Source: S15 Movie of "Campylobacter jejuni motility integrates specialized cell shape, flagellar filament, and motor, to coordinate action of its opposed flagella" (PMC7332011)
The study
The authors film C. jejuni, a helical bacterium with one flagellum at each pole, to learn how it coordinates the two flagella, and what cell shape and filament composition contribute to swimming and taxis.

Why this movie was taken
It is a control for the aerotaxis (oxygen-directed movement) assays. Two recordings are stacked: wild type in the upper panel, and a mutant lacking cheY, a chemotaxis signalling gene, in the lower panel. Cells are in a coverslip chamber edged with porous double-sided tape; oxygen is expected to be highest at the taped border. The imaging mode is not given in the caption; it is probably low-magnification (10×) dark-field of unlabelled cells, in which cells and other scattering material look bright. The frames carry no labels; the bright irregular edge at left is probably the tape border. Area 845 × 913 µm in total (about 1.3 µm per pixel); 350 s in 175 frames, so about 2 s per frame. No printed clock or scale bar.

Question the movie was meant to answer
How does the distribution of cells relative to the chamber border change over time in each strain?

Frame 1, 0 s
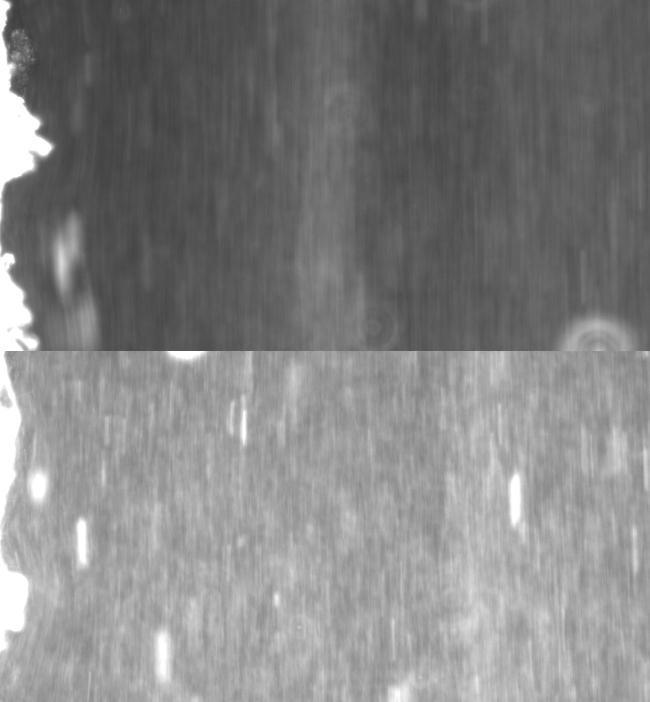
Campylobacter jejuni is a microaerophilic helical swimmer with a flagellum at each pole. Its respiration should draw down oxygen inside the chamber while air enters through the porous tape, so a gradient should build from the border inward. From work on this and related bacteria, receptors that sense oxygen or the cell's energy state control the kinase CheA. CheA phosphorylates CheY, which binds the flagellar motors and changes their rotation, so that the cell reverses. Timing reversals to recent conditions biases the swimming path. Cells without cheY can still power their flagella but should lack this steering, so the comparison tests whether any gathering at the border needs chemotaxis signalling rather than motility alone.

At this moment neither strain has gathered at the tape: scattered light from the cells shows no dense band along the border. Fluid flow, rather than swimming, probably dominates. Fine streaks in both panels run parallel to the border and bend around its contours, and the larger bright particles of the lower panel are mostly smeared the same way, whereas free swimmers would point in many directions. The mutant panel is brighter overall, which could mean more cells or just different exposure, so each strain is best compared with its own start.

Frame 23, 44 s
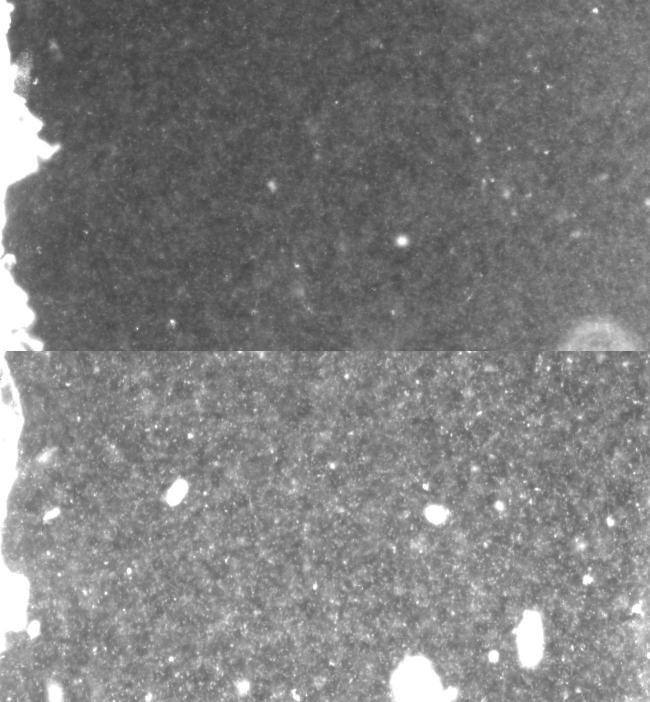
Neither strain has yet gathered at the tape, but the fast flow has died away, so cells can now redistribute by their own swimming. The streaks give way to distinct points by 2 s in the mutant and between 14 and 18 s in wild type, confirming that flow dominated at the start. A slower drift remains: mutant clumps, probably cell aggregates or debris, move together along the border at roughly 5-9 µm/s, and a bright wild-type particle at about 3 µm/s. Such shared motion is passive.

From about 30 s, wild-type scattering rises steadily, by about 40% far from the tape but only about 10% beside it. Cells may be arriving from deeper in the chamber, where respiration would first exhaust oxygen; uneven suspension could look similar.

In the mutant, a bright zone far from the tape retreats outward, at over 10 µm/s and then more slowly, and has nearly left by about 36 s. The fluid has almost no outward motion, so flow did not carry it; its cause is unclear. The rest of the mutant suspension dims evenly by about 15%, perhaps because cells settle or leave the focal depth, although lamp changes cannot be excluded.

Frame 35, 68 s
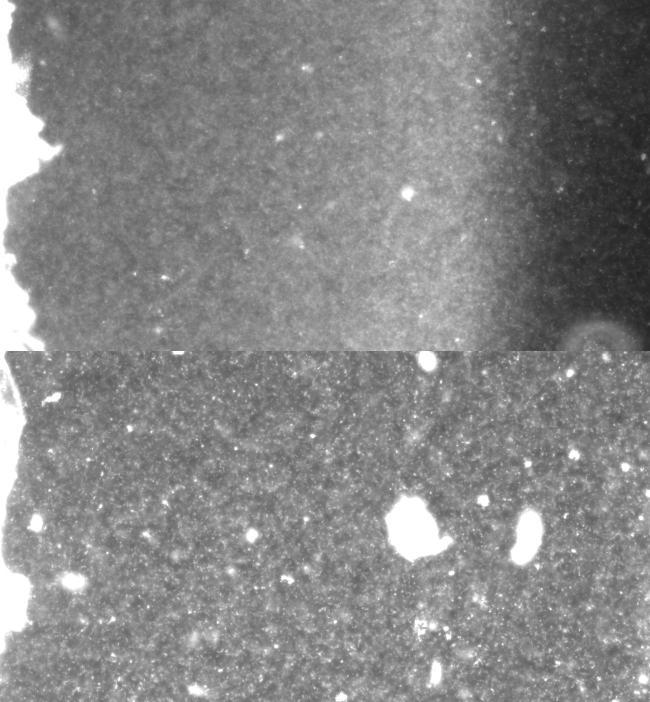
Wild-type cells are now migrating as a group toward the tape, while the mutant forms no such front. From about 52 s, a dense zone of scattering cells advances from the chamber interior with a fairly sharp rear edge, at roughly 10 µm/s, leaving a dark, depleted region behind. Flow does not explain this: the bright wild-type particle drifts along the border at only 2-3 µm/s, and specks stay visible in the dark region, arguing against lost illumination. Total scattering in view rose by well over half between about 30 and 64 s, so many of these cells came from beyond the field, and the brightening at 44 s was probably the front's leading part.

Respiration has probably emptied the interior of oxygen, and the cells there bias their reversals to climb the gradient. Suspension ahead of the front also brightens, right up to the border, but no dense band lines it yet.

Without cheY, cells stay spread out while clumps drift passively along the border at about 8 µm/s. This fits a need for CheY steering, although the two chambers' oxygen gradients may differ.

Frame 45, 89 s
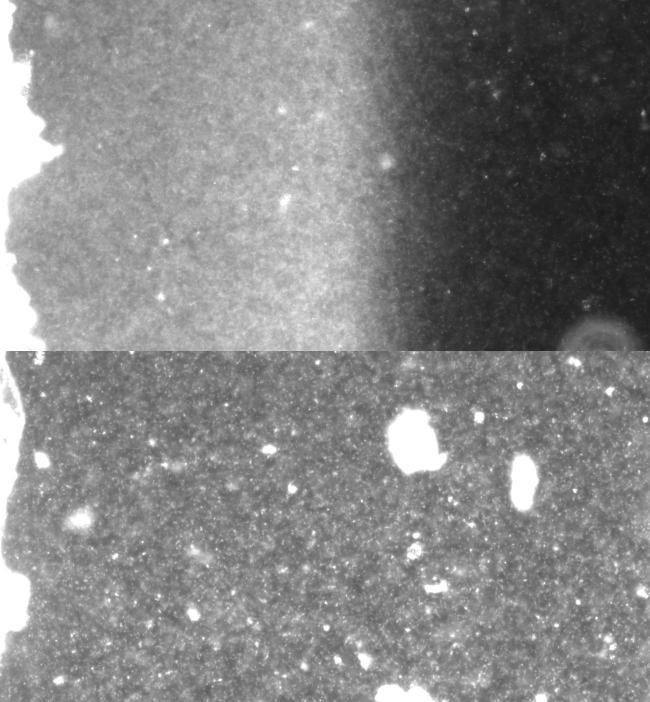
Wild-type cells keep swimming toward the tape as a group, crowding into the remaining strip of suspension and emptying the interior behind them. The rear edge of the dense zone advances steadily, about 150-160 µm in 21 s (7-8 µm/s), and now lies roughly 460 µm from the tape. It sweeps past the bright particle, which was well inside the dense zone at 68 s but now sits at its edge. That particle averaged only about 1.4 µm/s tapeward, mostly in the last 10 s as the edge reached it, while specks farther behind drift almost purely along the border. The cells are therefore moving through the fluid, not with it.

C. jejuni averages about 16 µm/s in broth in other work (PMC10790790), so the edge moves at roughly half a single cell's speed. That implies a strong net bias among reversing cells, perhaps tracking an oxygen-poor zone expanding outward. The few specks left behind may be poorly motile cells or debris. Scattering also rises toward the border, suggesting arrivals, but no distinct band lines it.

The cheY mutant still shows neither depletion nor a front; its large clump drifts passively along the border, slowing to about 5 µm/s.

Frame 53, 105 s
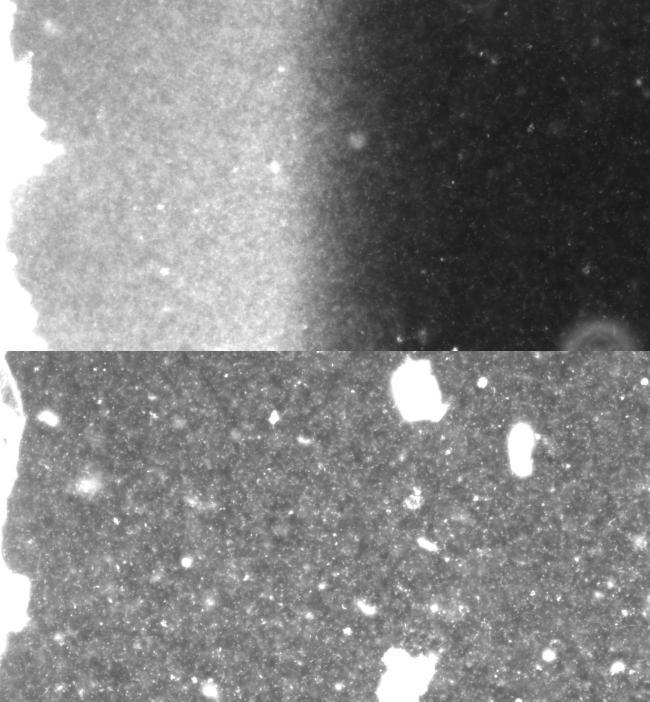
Wild-type cells are still concentrating toward the tape, and the oxygen-poor zone behind them is probably still growing. The rear edge of the crowd has advanced about 90 µm in 16 s, to roughly 360 µm from the tape. At 5-6 µm/s it is somewhat slower than before, possibly because oxygen supply through the tape is coming closer to balancing the crowd's respiration.

The whole remaining strip scatters more light, right up to the border, as expected if cells from the emptied interior are packed into it. It is still densest near its rear edge, so cells are not yet piling up at the tape. Drift may help a little: the bright particle, now left behind in the depleted zone, moved tapeward at about 2 µm/s, but particles inside the crowd moved mainly along the border. The edge outpaces both, so swimming still best explains its advance.

The cheY mutant remains evenly spread, with only passive clump drift at about 4 µm/s.

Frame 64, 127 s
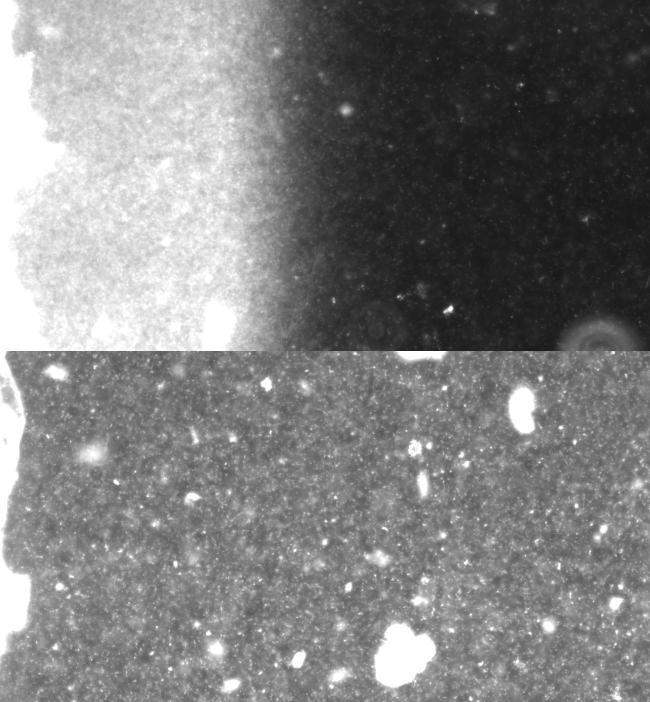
Wild-type cells are still packing toward the tape, but their retreat from the interior is clearly slowing. The crowd's rear edge has moved roughly 55 µm in 22 s (about 2.5 µm/s, half the previous pace) and now lies about 330 µm from the tape. This strengthens the idea that oxygen entering through the tape is nearing balance with the cells' respiration, so the oxygen-poor zone expands more slowly. Respiration itself is not visible here.

The whole strip scatters more, as expected if the cells are squeezed into less space. The brightening now reaches the border and the peak near the rear edge has largely flattened, so cells are spreading up to the tape without forming a distinct band there. Near-saturated signal could hide one, and the intense patch in the crowd is a drifting aggregate. The bright particle left behind moves tapeward at only about 0.7 µm/s, so drift contributes little.

The cheY mutant remains evenly spread, its clumps drifting along the border at about 2-4 µm/s.

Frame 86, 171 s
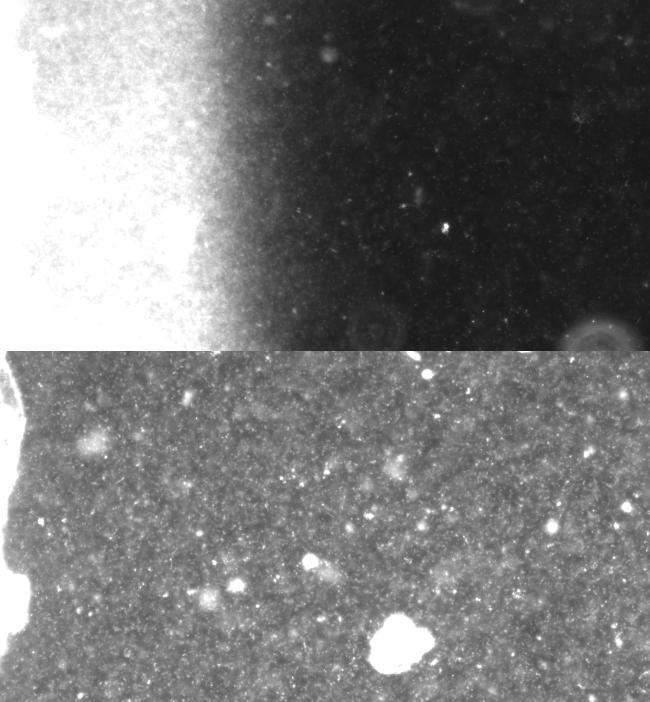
Wild-type cells have nearly stopped retreating from the interior and are holding as a dense crowd beside the tape. The crowd's rear edge advanced only about 50 µm, to roughly 280 µm from the border, at about 1.6 µm/s before 150 s and 0.8 µm/s afterwards. This fits oxygen entry through the tape approaching balance with the crowd's respiration. Swimming is harder to separate from drift now: the aggregate inside the crowd moves tapeward at about 1 µm/s, so flow could account for much of the late creep.

Scattering now saturates over about half of the strip, mostly where the aggregate is drifting along the border. The strip narrowed by only about a sixth, so compression may not explain all the brightening; drift may also carry in denser suspension. Saturation hides any distinct band at the tape.

The cheY mutant still shows no front or depletion. Its suspension and smaller clumps drift along the border at 2-4 µm/s with almost no motion toward or away from it, so flow neither gathers mutant cells nor readily explains their even spread. Its largest clump barely moves.

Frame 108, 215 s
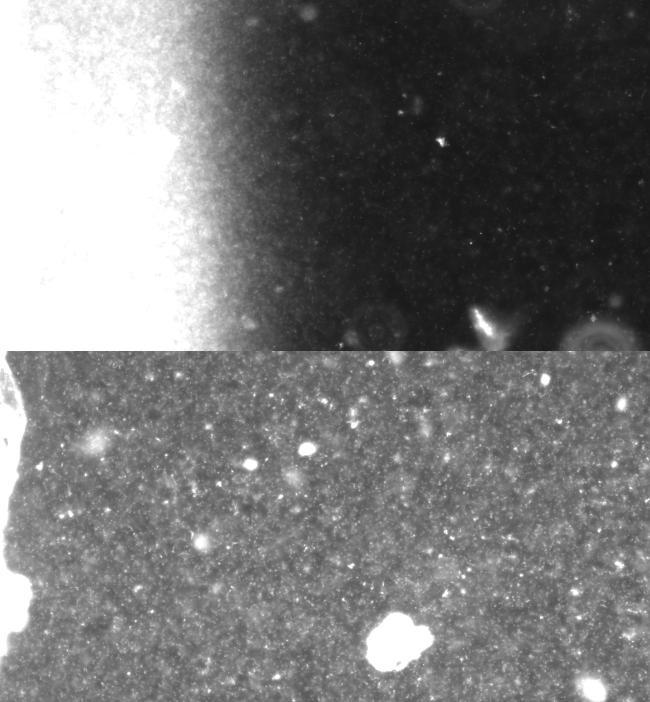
Wild-type cells are holding their place beside the tape, and the gathering is now close to a steady state. The crowd's rear edge crept only about 15 µm in 44 s (roughly 0.3 µm/s), to about 265 µm from the border. The aggregate at the edge and a hazy particle just behind it move tapeward somewhat faster, at about 0.6 µm/s, so drift alone could explain the creep; specks farther into the interior hardly move tapeward at all. More telling is that the crowd does not spread back into the dark interior, as motile cells would if unbiased. They are probably reversing when they swim into oxygen-poor fluid, though cells that stop there would look similar. Saturation now fills more of the strip, spreading with drift along the border, so it need not mean fresh arrivals.

The cheY mutant stays evenly spread, its smaller clumps drifting along the border at 3-4 µm/s. Its largest clump stays almost in place among them, so it may be touching the glass.

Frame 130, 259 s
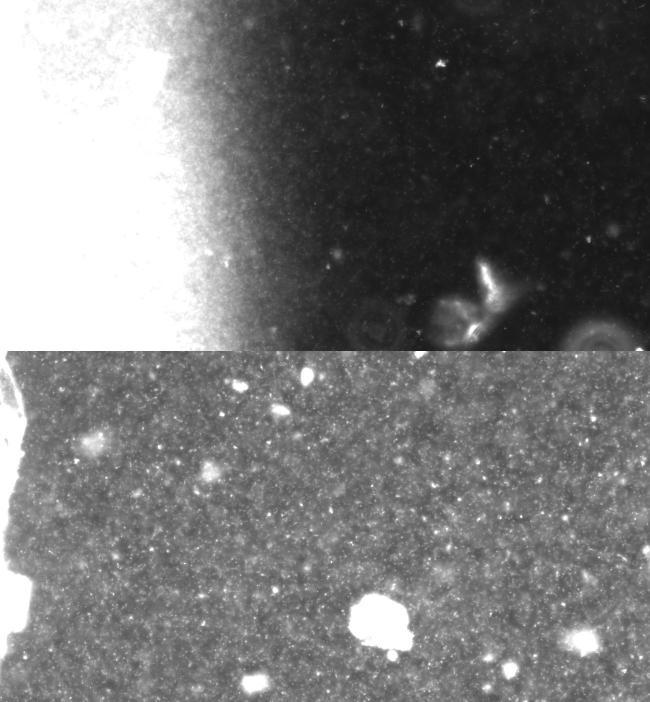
Wild-type cells have reached a nearly steady distribution. The crowd's rear edge has stopped advancing and even eases outward by up to about 10 µm, to roughly 270 µm from the tape. In the depleted interior, flow runs almost purely along the border: a bright particle drifts about 100 µm that way (2.3 µm/s) with no clear tapeward movement. Beside the crowd's edge, however, particles still move tapeward at roughly 0.5-1 µm/s, and one passes from just outside the edge to just inside it. The edge therefore no longer follows the particles around it, so drift alone does not set its position.

The edge remains graded rather than smearing into the interior, so it is probably held where oxygen entry balances respiration and cells turn back from oxygen-poor fluid. Cells that lose motility there remain an alternative. Saturation spreads with the aggregate along the border, so density inside the crowd cannot be judged.

The cheY mutant still forms no crowd, and its smaller clumps drift at 1.5-2.3 µm/s. Its largest clump creeps about 30 µm while turning, so it is not firmly stuck, but may drag on the glass.

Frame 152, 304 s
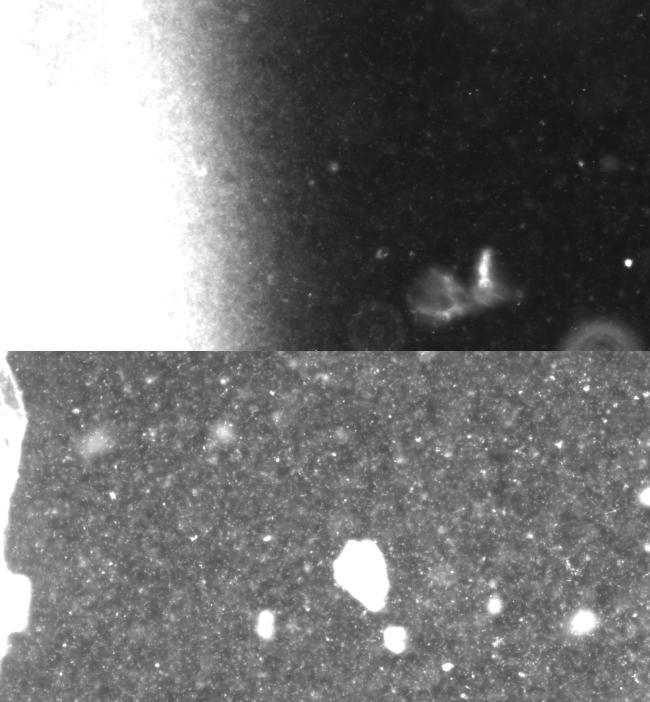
Wild-type cells are still holding a nearly steady position beside the tape. The graded rear edge of the crowd has stayed roughly 275 µm from the border, shifting outward by only about 2-6 µm, and cells have not refilled the dark interior. Flow in that depleted zone remains almost wholly along the border: the bright particle moves about 2 µm/s that way, with no clear tapeward movement, until it leaves view near 296 s. A particle in the graded edge meanwhile moves tapeward at about 0.7 µm/s and sinks about 20 µm deeper into the crowd, yet the edge does not follow it. This lasting boundary fits continued oxygen entry balanced by respiration, with cells turning back from oxygen-poor fluid, though loss of motility there remains possible.

The angular, saturated outline that I read as the drifting aggregate also leaves along the border, yet the strip stays saturated. The aggregate alone therefore probably does not cause the saturation; densely packed cells likely contribute.

The cheY mutant remains evenly spread, without a front or border band. Most clumps drift at 1-2 µm/s, and the largest now moves with them, at about 1.6 µm/s, while turning, so any drag on the glass has eased.

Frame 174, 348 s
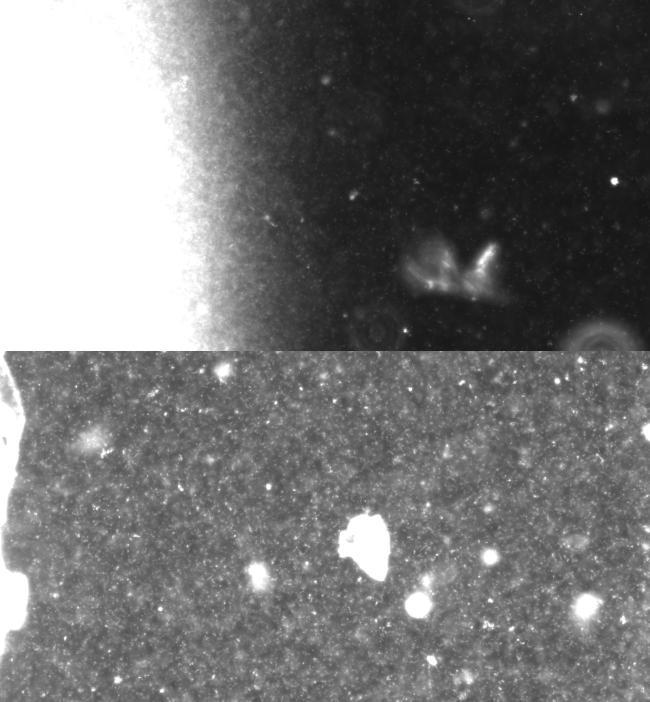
Wild-type cells end the recording still held beside the tape, with no sign of dispersing. The crowd's rear edge remains about 270 µm from the border, shifting by no more than about 10 µm, and the interior stays depleted. Particles in the depleted zone and within the graded edge drift at about 2-3 µm/s, nearly parallel to the slightly tilted edge, so flow neither pushes the crowd tapeward nor supplies an obvious barrier. Oxygen-guided reversals probably maintain the boundary, although loss of motility in oxygen-poor fluid is still possible and saturation hides any band at the tape.

The cheY mutant never gathers or empties its interior, as expected of cells that swim without steering. Its suspension has, however, dimmed evenly by nearly 30% since the start, about half of that in the first minute. Cells may have settled or left the focal depth, although lamp changes are possible; none of this loss favours the border. Individual swimming is not resolved here, and oxygen was not measured in either chamber. Its clumps drift at anything from almost zero to about 2 µm/s, probably because they lie at different heights in the flow.

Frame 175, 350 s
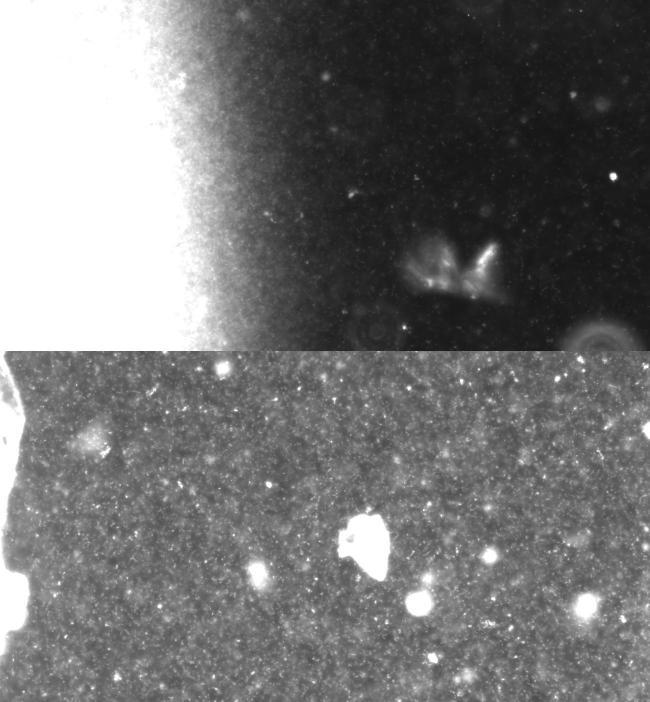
Neither strain's distribution changes over these last 2 s. The wild-type crowd stays beside the tape with its graded rear edge in place, while particles in the depleted zone drift along the border at about 2-3 µm/s. The cells therefore end in a maintained distribution, probably set by oxygen entry, respiration and CheY-guided reversals.

The cheY mutant remains evenly spread. Its smaller clumps shift only about 1-5 µm and the largest hardly moves, yet much of the fine speckle between them rearranges. Mutant cells may therefore still be swimming, just without a shared direction, although frames 2 s apart cannot separate swimming from tumbling in the flow or passing through focus.

Over the whole recording, wild type emptied the interior and packed toward the border, mostly between about 50 and 150 s, and the mutant did neither. This supports a need for CheY signalling, given comparable motility and oxygen gradients, which this movie does not measure.

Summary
*C. jejuni* cells respire oxygen while air enters through the porous tape, so a gradient probably builds from the border inward. Receptors acting through CheA and CheY then bias motor reversals so that cells stay in or move toward favourable oxygen. Neither oxygen nor single-cell reversals are visible here.

Flow dominated at first, and neither strain was gathered at 0 s. Wild-type scattering rose from about 30 s as cells arrived from beyond the field. From about 52 s their rear edge crossed the view at about 10 µm/s, much faster than particles drifted toward the tape. It lay about 460 µm from the tape at 89 s, 330 µm at 127 s and 280 µm at 171 s, slowing steadily. Drift may explain its last creep, to about 265 µm at 215 s. It then held at 265-275 µm to 350 s, although particles beside it still drifted tapeward at times, and the interior stayed depleted. This fits oxygen supply balancing respiration, with cells turning back from oxygen-poor fluid. The cheY mutant stayed evenly spread while its clumps drifted passively, but its suspension dimmed evenly by nearly 30%, perhaps as cells settled or because the lamp changed.

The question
Wild-type cells went from spread out (0 s) to packed within about 270 µm of the border, mostly between 50 and 150 s, then held there. The cheY mutant showed no tapeward front, depletion or border band. A bright zone in its interior retreated away from the tape and had nearly left by about 36 s; flow did not carry it, and its cause is unknown. The movie answers the distribution question clearly at the scale of the chamber: compare 0, 89, 171, 259 and 350 s. It is only partial for the finer profile, because saturation, spreading from about 150 s, hides density next to the tape. It supports a need for CheY, but this is one recording per strain, and neither oxygen nor mutant motility is measured. In tube and plate assays a cheA mutant kept 50-70% of wild-type migration (PMC3558505), so bypasses may exist.

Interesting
1. At 89 s, wild-type cells are densest near the crowd's rear edge, not at the tape. Cells may pile up as the oxygen-poor zone overtakes them, or may avoid high oxygen near the air; a C. jejuni receptor, CetZ, has been proposed to steer cells away from it (PMC3558505). I am confident of the peak, but unsure of the cause. Unsaturated imaging with an oxygen sensor, while varying outside oxygen, would separate these.

2. The front stops short of the tape, and its edge stays graded. In a companion wild-type recording (S13) the crowd instead closes right onto the border, so the stopping point varies between chambers. It may mark where supply meets demand, which is moderately likely. Lower cell density or higher outside oxygen should then move it inward. Tracking cells across the edge would distinguish turning back from loss of motility.

3. The mutant suspension contains many clumps. C. jejuni lacking the chemotaxis scaffolds CheV or CheW autoagglutinate more (PMC7176700), so aggregation could be related to lost signalling. My confidence is low: I found no matching test of cheY, the clumps may be debris or reflect preparation, and saturation could hide wild-type ones. Matched, replicate suspensions with a complemented strain and viability staining would test this.

